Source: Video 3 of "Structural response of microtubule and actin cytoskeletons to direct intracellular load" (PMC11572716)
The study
The authors inject a small amount of ferrofluid into the nucleus of living Chinese Hamster Ovary (CHO) cells, pull on it with magnetic tweezers (forces of nanonewtons), and study how the microtubule and actin cytoskeletons respond to a load applied from inside the cell.

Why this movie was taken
It is the actin part of the deformation analysis, in a cell without inhibitor. The cell expresses Lifeact-StayGold, which labels filamentous actin (shown in grey): a dense meshwork around the nucleus and stress fibers underneath. Both panels show the same spinning-disk confocal images during a creep experiment, in which a constant force is kept on the nucleus. Left: images alone. Right: the same images with magenta arrows giving local actin displacement, measured by particle image velocimetry against a reference image taken just before the force. Frames are 1 s apart; the clock runs from 00:00 to 00:09. In the related figure, time 0 is force onset; the force direction in this movie is not stated. Bottom right: white bar 10 µm; magenta arrow 0.2 µm of displacement.

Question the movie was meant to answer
Does filamentous actin move or deform when the nucleus is pulled, and if so where, in which direction and by how much?

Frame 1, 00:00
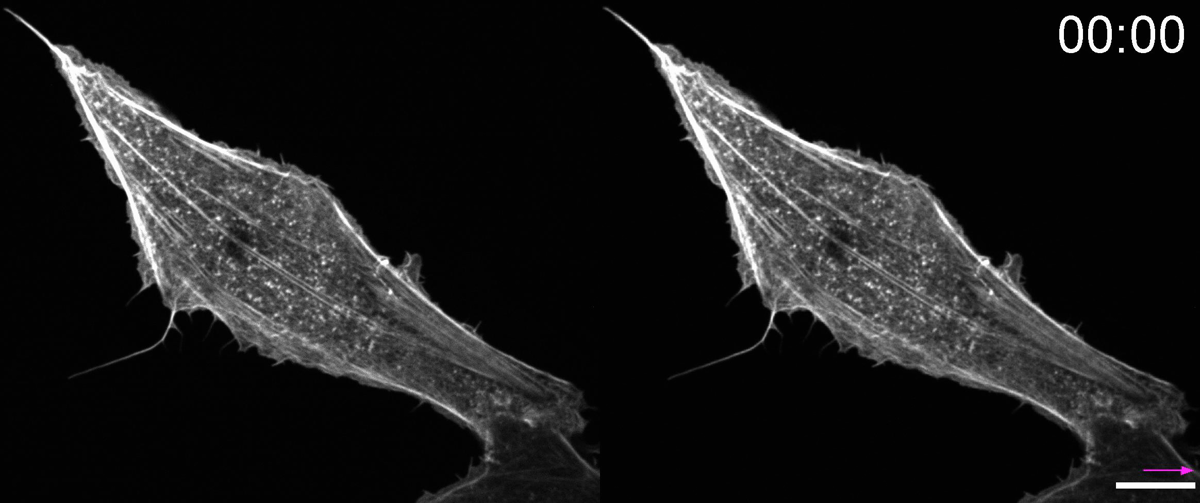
This CHO cell holds its spindle shape through an actin skeleton anchored to the substrate, and the experiment asks whether that skeleton moves when the nucleus is pulled from inside. Lifeact-StayGold reports filamentous actin: thick contractile bundles line both concave edges and converge on the narrow tip, while thinner stress fibers run along the long axis beneath the cell body. In adherent cells generally, myosin II keeps such bundles under tension and focal adhesions pin their ends. Between them lie a finer meshwork and many actin puncta, possibly endocytic patches or small cortical assemblies. Short filopodia and a long, thin process, perhaps a retraction fiber, extend from the margin, and the far end touches a neighbor.

The nucleus is unlabelled, so its outline cannot be read; a small actin-poor patch near mid-cell may lie under it or under the ferrofluid, but that is a guess. Pulling could reach actin through LINC complexes, the perinuclear meshwork or cytoplasmic drag, whereas adhesion-anchored fibers should resist.

For now the network is at its reference: the fibers look straight and intact, and no displacement arrows overlie the cell (the lone arrow is the 0.2 µm scale). Any later load-driven motion must be judged against ordinary actin turnover and contractile flow.

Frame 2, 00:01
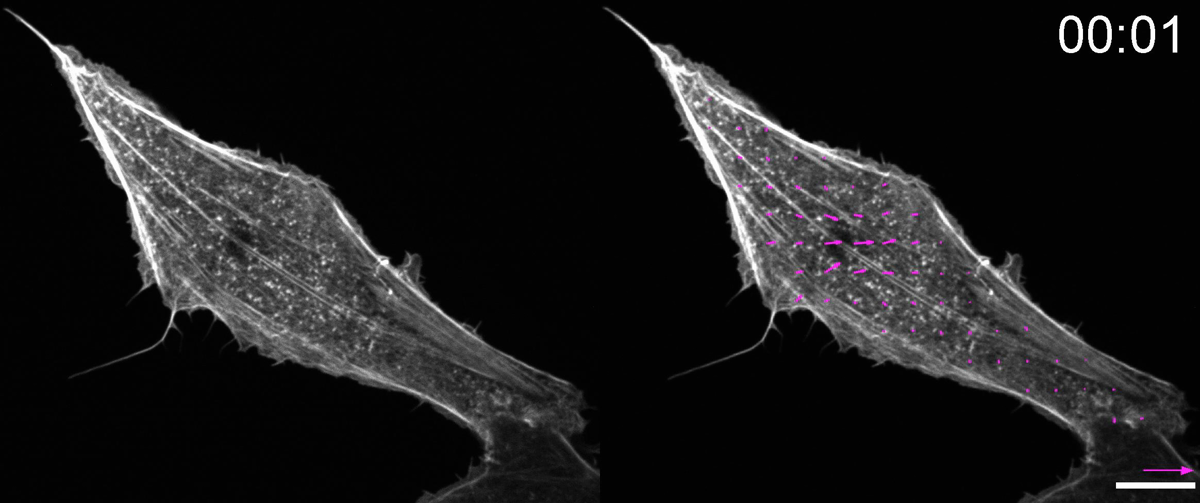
The actin network yields within the first second, but only slightly and mainly in mid-cell. The displacement map shows filamentous actin around and just ahead of the actin-poor patch shifting toward the broad convex flank, oblique to the long stress fibers. The largest vectors reach 0.07–0.08 µm, shrink within several micrometers and almost vanish toward both cell ends. Puncta touching the patch move a little more, about 0.10–0.14 µm.

The patch itself advances the same way: its darkest part shifts by roughly 0.2 µm while its rear brightens. This fits a shadow or imprint of the nucleus or ferrofluid, though neither is labelled. Vectors converge behind the patch and spread weakly ahead, as expected if a local pull drags a connected network; stage drift would move everything equally, and contractile flow would rarely start so abruptly. The nucleus probably passes load through LINC complexes or cytoplasmic drag, so the force likely points along the longest vectors.

The edge bundles hold, consistent with firm adhesions, but the thin double fiber leading away from the patch bows sideways by about 0.05 µm before fading back to rest several micrometers on.

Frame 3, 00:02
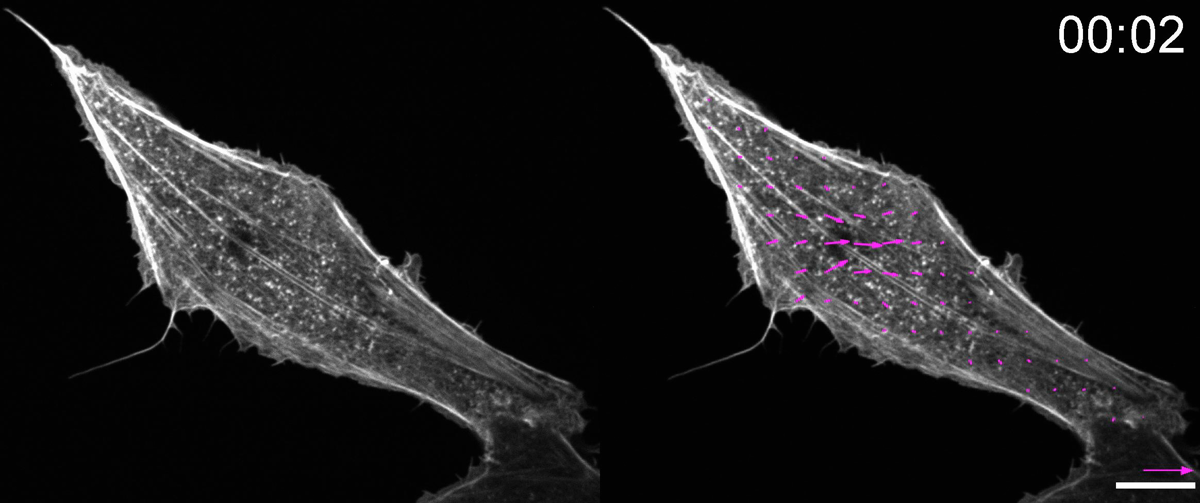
The actin network keeps creeping under the load but is already slowing. Peak displacement, still just ahead of the actin-poor patch, grows from about 0.08 to 0.11 µm, so this second adds about half of what the first did or less. That suggests a viscoelastic network in which motion is fast at first and then slows, perhaps as crosslinks slip and fluid drains through the mesh.

The direction barely changes, and the vectors lengthen most around the patch and ahead of it, while the cell ends stay nearly still. Actin therefore stretches behind the pull and is compressed ahead of it, where vectors also fan slightly apart. Neighboring rows a few micrometers to either side move markedly less, implying shear of 1–2% at that scale.

The patch's dark center has now advanced by about 0.3 µm, farther than the puncta touching it (roughly 0.15–0.19 µm). Whatever casts it may therefore be moving more than the actin it drags. The thick edge bundles stay in place, so the steep fall-off probably reflects both anchorage and mesh elasticity.

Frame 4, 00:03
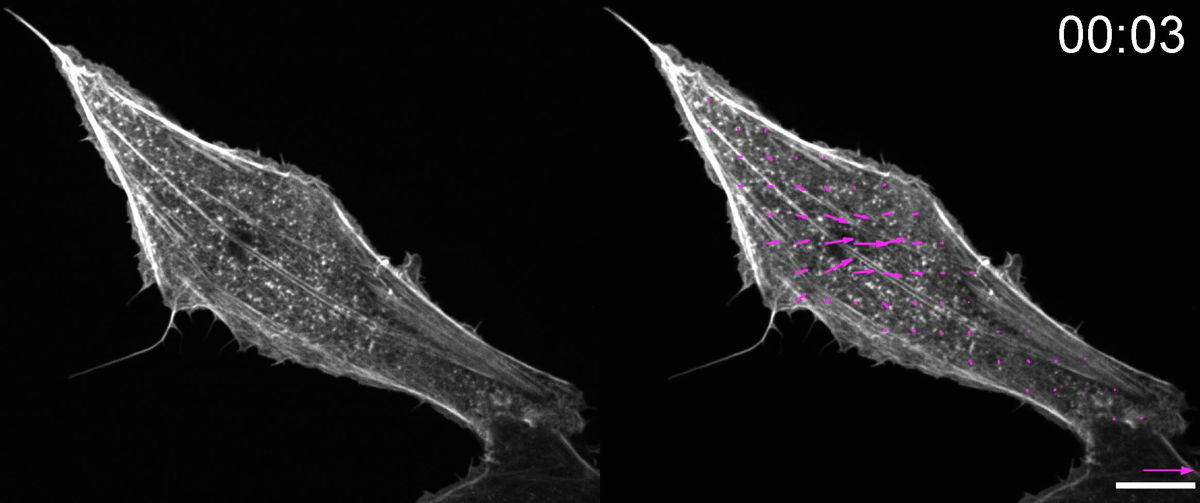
The perinuclear actin keeps creeping, ever more slowly. Peak displacement just ahead of the actin-poor patch rises from about 0.11 to 0.13 µm, so successive seconds have added roughly 0.08, 0.03 and 0.02 µm.

The longer vectors around the patch mostly grow by a similar fraction, about 10–25%, and turn little, so at a scale of several micrometers actin still deforms as a connected continuum. Displacement dies away before the convex flank and toward the cell ends, with strain of about 2% between neighboring vectors. Close to the patch the picture is less uniform: touching puncta have moved 0.16–0.22 µm, while the dark center has moved nearly 0.4 µm. Local slip of the nucleus or ferrofluid past the mesh therefore cannot be excluded.

The slowing could come from crosslink slip and drainage, but actin may simply be following a nucleus that itself creeps, and microtubules woven through the mesh probably share the load. Slowing alone cannot show how much of the deformation is elastic; that would need force release. No bundle visibly breaks, so rapid actin remodeling is not needed to explain this second.

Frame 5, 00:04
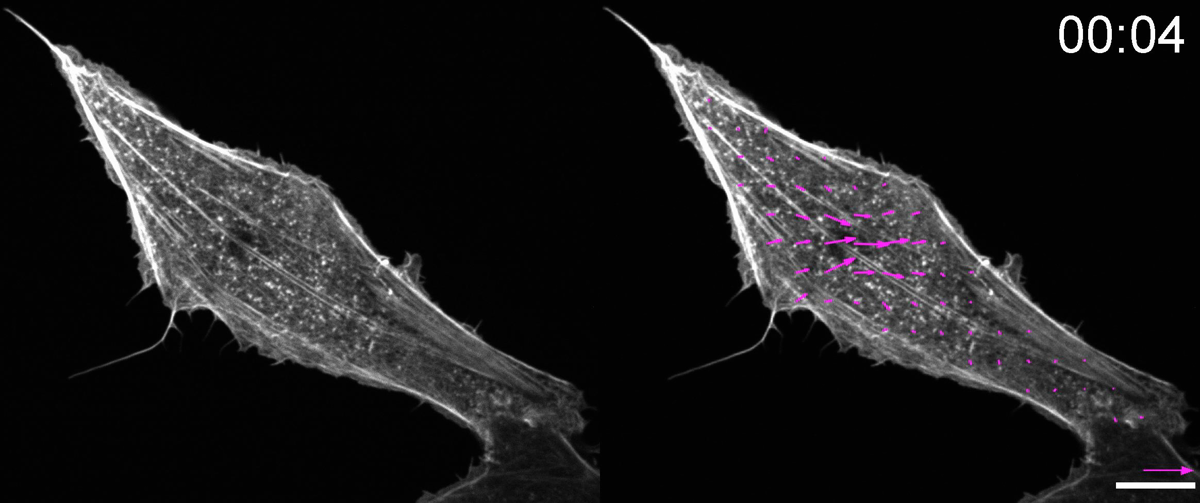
The actin network keeps creeping, unevenly from place to place. The peak vector just ahead of the actin-poor patch stays near 0.14 µm, but this is not a general stop: vectors flanking the patch gain about 10–20%, vectors farther ahead lengthen as well, and puncta on the convex-flank side of the patch move on from roughly 0.22 to 0.26 µm. The actin closest to the load is therefore still yielding.

Load could be spreading forward through the mesh as crosslinks rearrange or fluid drains, or the nucleus could be creeping on. The gains in the map are only 10–20 nm, close to what image correlation can resolve, so their shared direction is more persuasive than the pause of a single vector.

The patch continues forward and its lobe on the side away from the convex flank shrinks, as brighter actin fills in from behind. Cytoplasm with its actin may be closing in behind the load. Actin near the margins and far ends still barely moves, so the deformation remains local, and no stress fiber visibly breaks.

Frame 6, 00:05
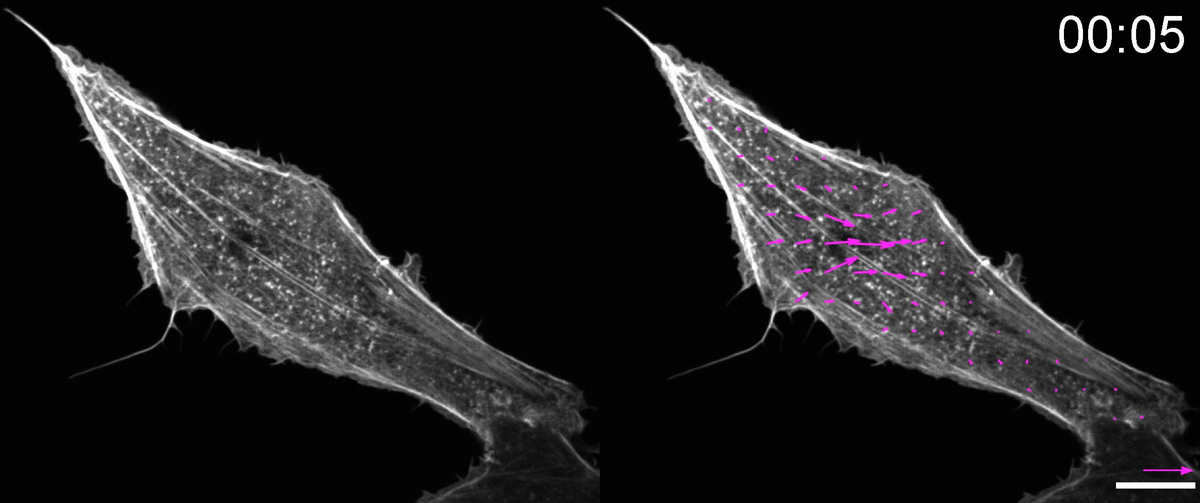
The actin network is still creeping, without a plateau. Peak displacement just ahead of the actin-poor patch rises to about 0.16 µm, and actin at the patch and on both its flanks gains roughly 10–15%. Actin farther ahead, toward the convex flank, gains less, and the margins and cell ends hardly move.

The peak vector paused last second and jumps now, whereas the puncta beside the patch lengthen their path through both seconds, the farthest reaching about 0.3 µm. With gains of only 10–25 nm in the map, its uneven steps are probably tracking noise; intermittent crosslink slip or small nuclear advances are possible but unproven. Averaged over the last two seconds, creep of the peak vector is about 0.015 µm/s, well below the first second's 0.08 µm, so slow viscoelastic flow still fits.

Flanking actin still converges behind the pull. The thin double fiber leading away from the patch is now bowed sideways by up to roughly 0.08 µm, so at least this stress fiber is being carried with the mesh, while the edge bundles keep their line.

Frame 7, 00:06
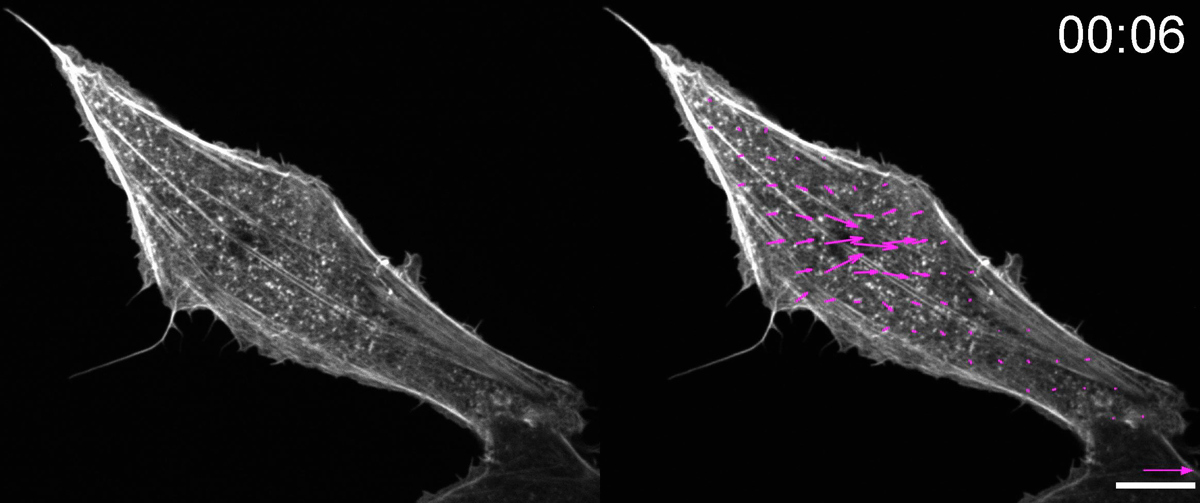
The actin network keeps creeping, and six seconds of motion look like one continuous, slowing process. Peak displacement just ahead of the actin-poor patch rises to about 0.175 µm, matching the recent average of 0.015 µm/s. The peak values roughly follow a power of time a little below one half. Power-law creep with exponents of 0.1–0.5 is usual in other cells (PMC8523554); crosslinks releasing over many timescales could produce it, as could actin following a creeping nucleus.

Actin at the patch, on both flanks and one step farther ahead gains about 10–20% together, the most on the flank away from the convex side, so the network still seems connected. Stretch behind the patch reaches about 2.4% between neighboring vectors, and actin ahead is compressed by up to about 2%. Right beside the patch, puncta displaced by about 0.2–0.3 µm imply steeper strain over shorter distances.

The dark patch is now clearly farther forward than at the start, with a brighter rear and a darker front. The margins and far ends barely move, and no stress fiber visibly breaks, so the load remains local.

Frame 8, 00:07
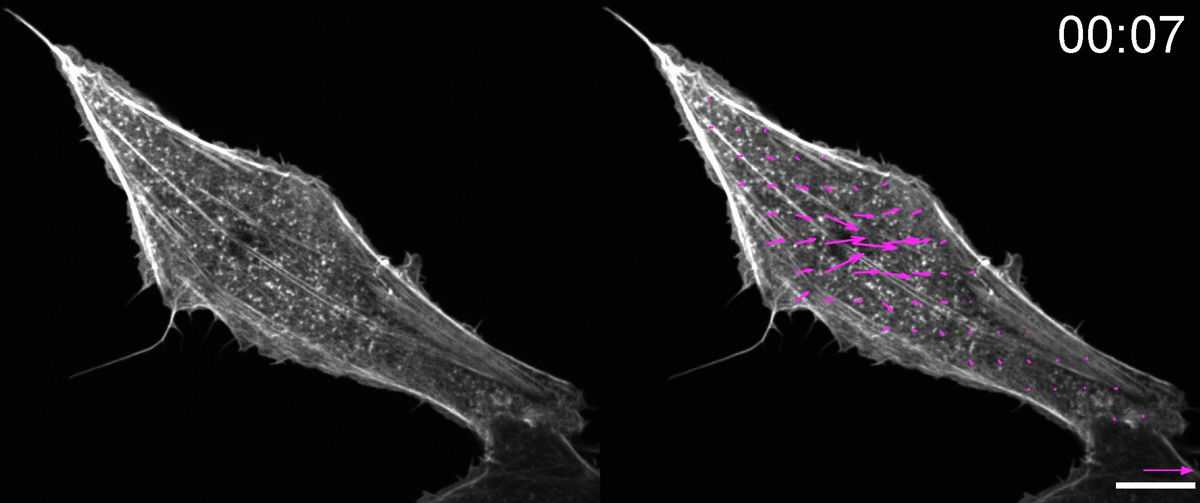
The actin network is still creeping under the load, but by barely resolvable steps. Peak displacement just ahead of the actin-poor patch stays between 0.17 and 0.18 µm, while several vectors next to it lengthen by roughly 5–10%. Puncta near the patch likewise show little common advance, although one bright punctum on its convex-flank side moves on to about 0.32 µm. The peak vector paused at 00:04 while its surroundings kept moving, so I would not call this a plateau.

The shape of the strain is more informative. Behind the pull, flanking actin on both sides points inward, narrowing the mesh by about 2%, similar to its stretch along the force axis. One flank's vector looks steeper than before, but by only a few degrees, within noise. A nearly area-conserving material would narrow this way, as could cytoplasm drawn in behind a moving nucleus. Ahead, compression is of similar size but sideways spreading is much weaker, so the mesh may thicken out of plane or lose fluid there.

The edge bundles and cell ends hardly move, so strain remains local.

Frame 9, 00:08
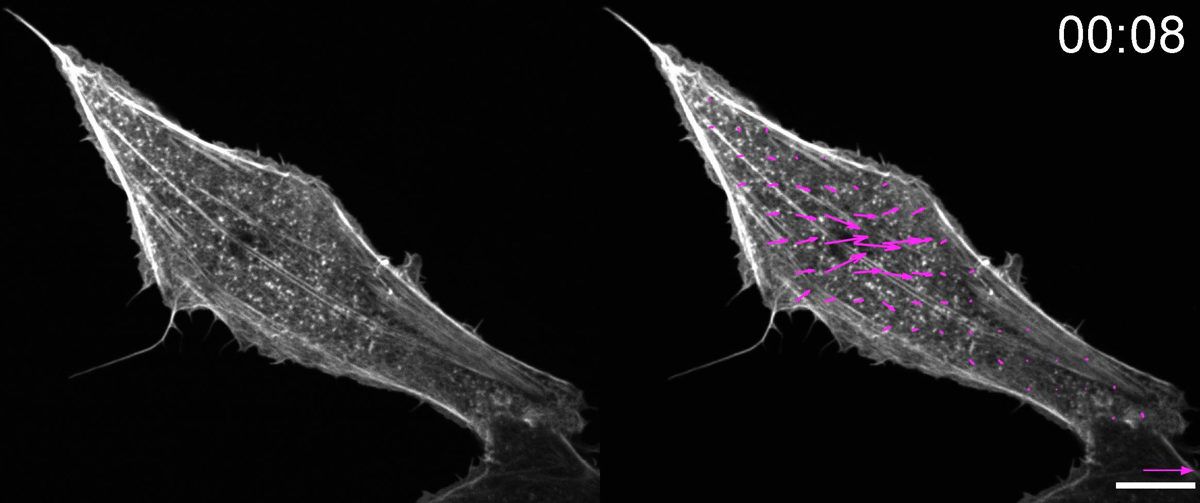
The actin network is still giving way to the steady pull, in steps of only about 0.01 µm. Peak displacement just ahead of the actin-poor patch edges up to about 0.185 µm, and actin at the patch and on its flanks gains roughly 3–8%, with little change in direction. A square-root law from the first second would predict about 0.21 µm here, so this site fits an exponent nearer 0.4. Actin beside the patch climbs more steeply: one bright punctum on the convex-flank side reaches about 0.36 µm. The exponent thus depends on position, and a slowing nucleus could impose such curves as well as crosslinks releasing over many timescales.

Farther ahead and off the pulling axis, one vector near the convex flank lengthens from about 0.045 to 0.06 µm and leans outward. The puncta and mesh beneath it show no comparable step, so sideways yielding there is not established this second.

The edge bundle beside it keeps its line to within about 0.02 µm, and the cell ends barely move, consistent with firm anchorage.

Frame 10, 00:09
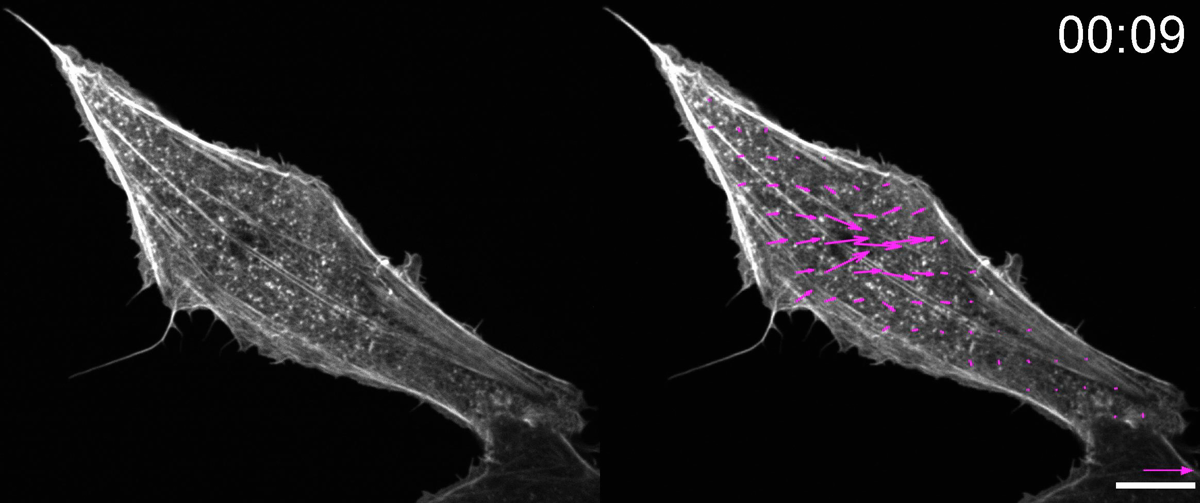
The actin network is still yielding after nine seconds of pull. The largest vectors now reach 0.19–0.2 µm, almost equal just ahead of the actin-poor patch and on its flank away from the convex side, where the gain is roughly 8–10% and the mesh behind is stretched by nearly 3%. These vectors average over several micrometers: puncta touching the patch have moved farther, about 0.25–0.4 µm, so strain there is steeper.

The patch has kept pace with or outrun them. Its dark center lies about 0.75 µm ahead of its starting point, part of which may be a change of shape, since its lobe away from the convex flank has shrunk to little more than half its area. That fits a nucleus or ferrofluid moving ahead and actin closing in behind, but neither is labelled.

Small vectors toward the far end change direction, which marks the noise level. Overall, actin moves with the pull mainly within several micrometers of mid-cell. The thin double fiber ahead is bowed by up to roughly 0.09 µm, while edge bundles hold within about 0.02 µm. Probably crosslinked mesh transmits the load and adhesions confine it. Without force release, the elastic share stays unknown.

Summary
This CHO cell's filamentous actin behaves as a connected, viscoelastic network that is dragged locally when the nucleus is pulled. The reference state at 00:00 shows bright edge bundles, thinner stress fibers, fine meshwork and many puncta. By 00:01, actin around and just ahead of a mid-cell actin-poor patch had shifted by up to 0.08 µm toward the convex flank. Creep then slowed: the largest vector reached about 0.11 µm at 00:02, 0.16 µm at 00:05 and 0.19–0.2 µm at 00:09. Puncta touching the patch moved farther, about 0.25–0.4 µm. The patch itself advanced too, by roughly 0.2 µm in the first second and 0.75 µm by the end, with its rear filling in. Throughout, actin converged behind the pull, was compressed ahead of it and moved much less toward the cell ends. Strain between neighboring vectors reached 2–3%, and was higher right beside the patch. No stress fiber visibly broke, although a thin double fiber ahead of the patch bowed by up to about 0.09 µm.

The nucleus probably loads actin through LINC complexes, perinuclear meshwork or cytoplasmic drag. Mesh elasticity, stress fibers and adhesions probably confine the motion, while releasing crosslinks, draining fluid or a creeping nucleus could set its slow time course.

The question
Filamentous actin does move and deform, so the movie answers the question clearly for this cell and imaging plane. The map at 00:01 already shows the pattern, 00:02 and 00:05 show it growing, and 00:09 shows the largest motion: about 0.2 µm in the map, up to about 0.4 µm for single puncta. Actin moves mainly toward the convex flank, strongest within several micrometers of the actin-poor patch, with flanking actin turned inward behind the pull. The edge bundles shift sideways by no more than about 0.02 µm along most of their length.

The cause is answered only partly. The nucleus is unlabelled and the force direction unstated, so alignment with the load is inferred; the advancing patch supports it. Sliding of edge bundles along their own length would be hard to see. No force release separates elastic from permanent deformation.

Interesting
First, the actin-poor patch advances farther than the actin around it, and no clear backward flow appears beside it at 00:05–00:09. The nucleus or ferrofluid may slip through the mesh while cytoplasm closes in behind. In the study's latrunculin-treated cell a dark body, probably the ferrofluid, moved about 3 µm in 2 s and bright cytoplasm filled its wake, so actin may normally limit such slip; that cell may have felt a different force. Confidence is moderate for the advance, low for slip. Labelling the nucleus and tracking actin and inert particles in three dimensions would test this.

Second, thin stress fibers do not all follow the mesh. The single fiber entering the patch from behind hardly shifts sideways there, while puncta beside it move 0.2–0.4 µm; the double fiber ahead bows by up to 0.09 µm, about what full coupling to the mesh would give. Fiber and puncta may lie at different depths or be linked unevenly. Confidence is low to moderate, because these shifts are below one resolution element. Tracking fibers and puncta separately, with clathrin and adhesion markers, would show where they are coupled.

Third, peak displacement follows roughly time to the power 0.4, within the 0.1–0.5 reported for other cells (PMC8523554), but individual sites range from about 0.3 to 0.6. Releasing crosslinks could explain this, or a creeping nucleus could impose it. Confidence is low from nine seconds in one cell. Label the nucleus, release the force, and repeat after perturbing crosslinkers or LINC complexes.

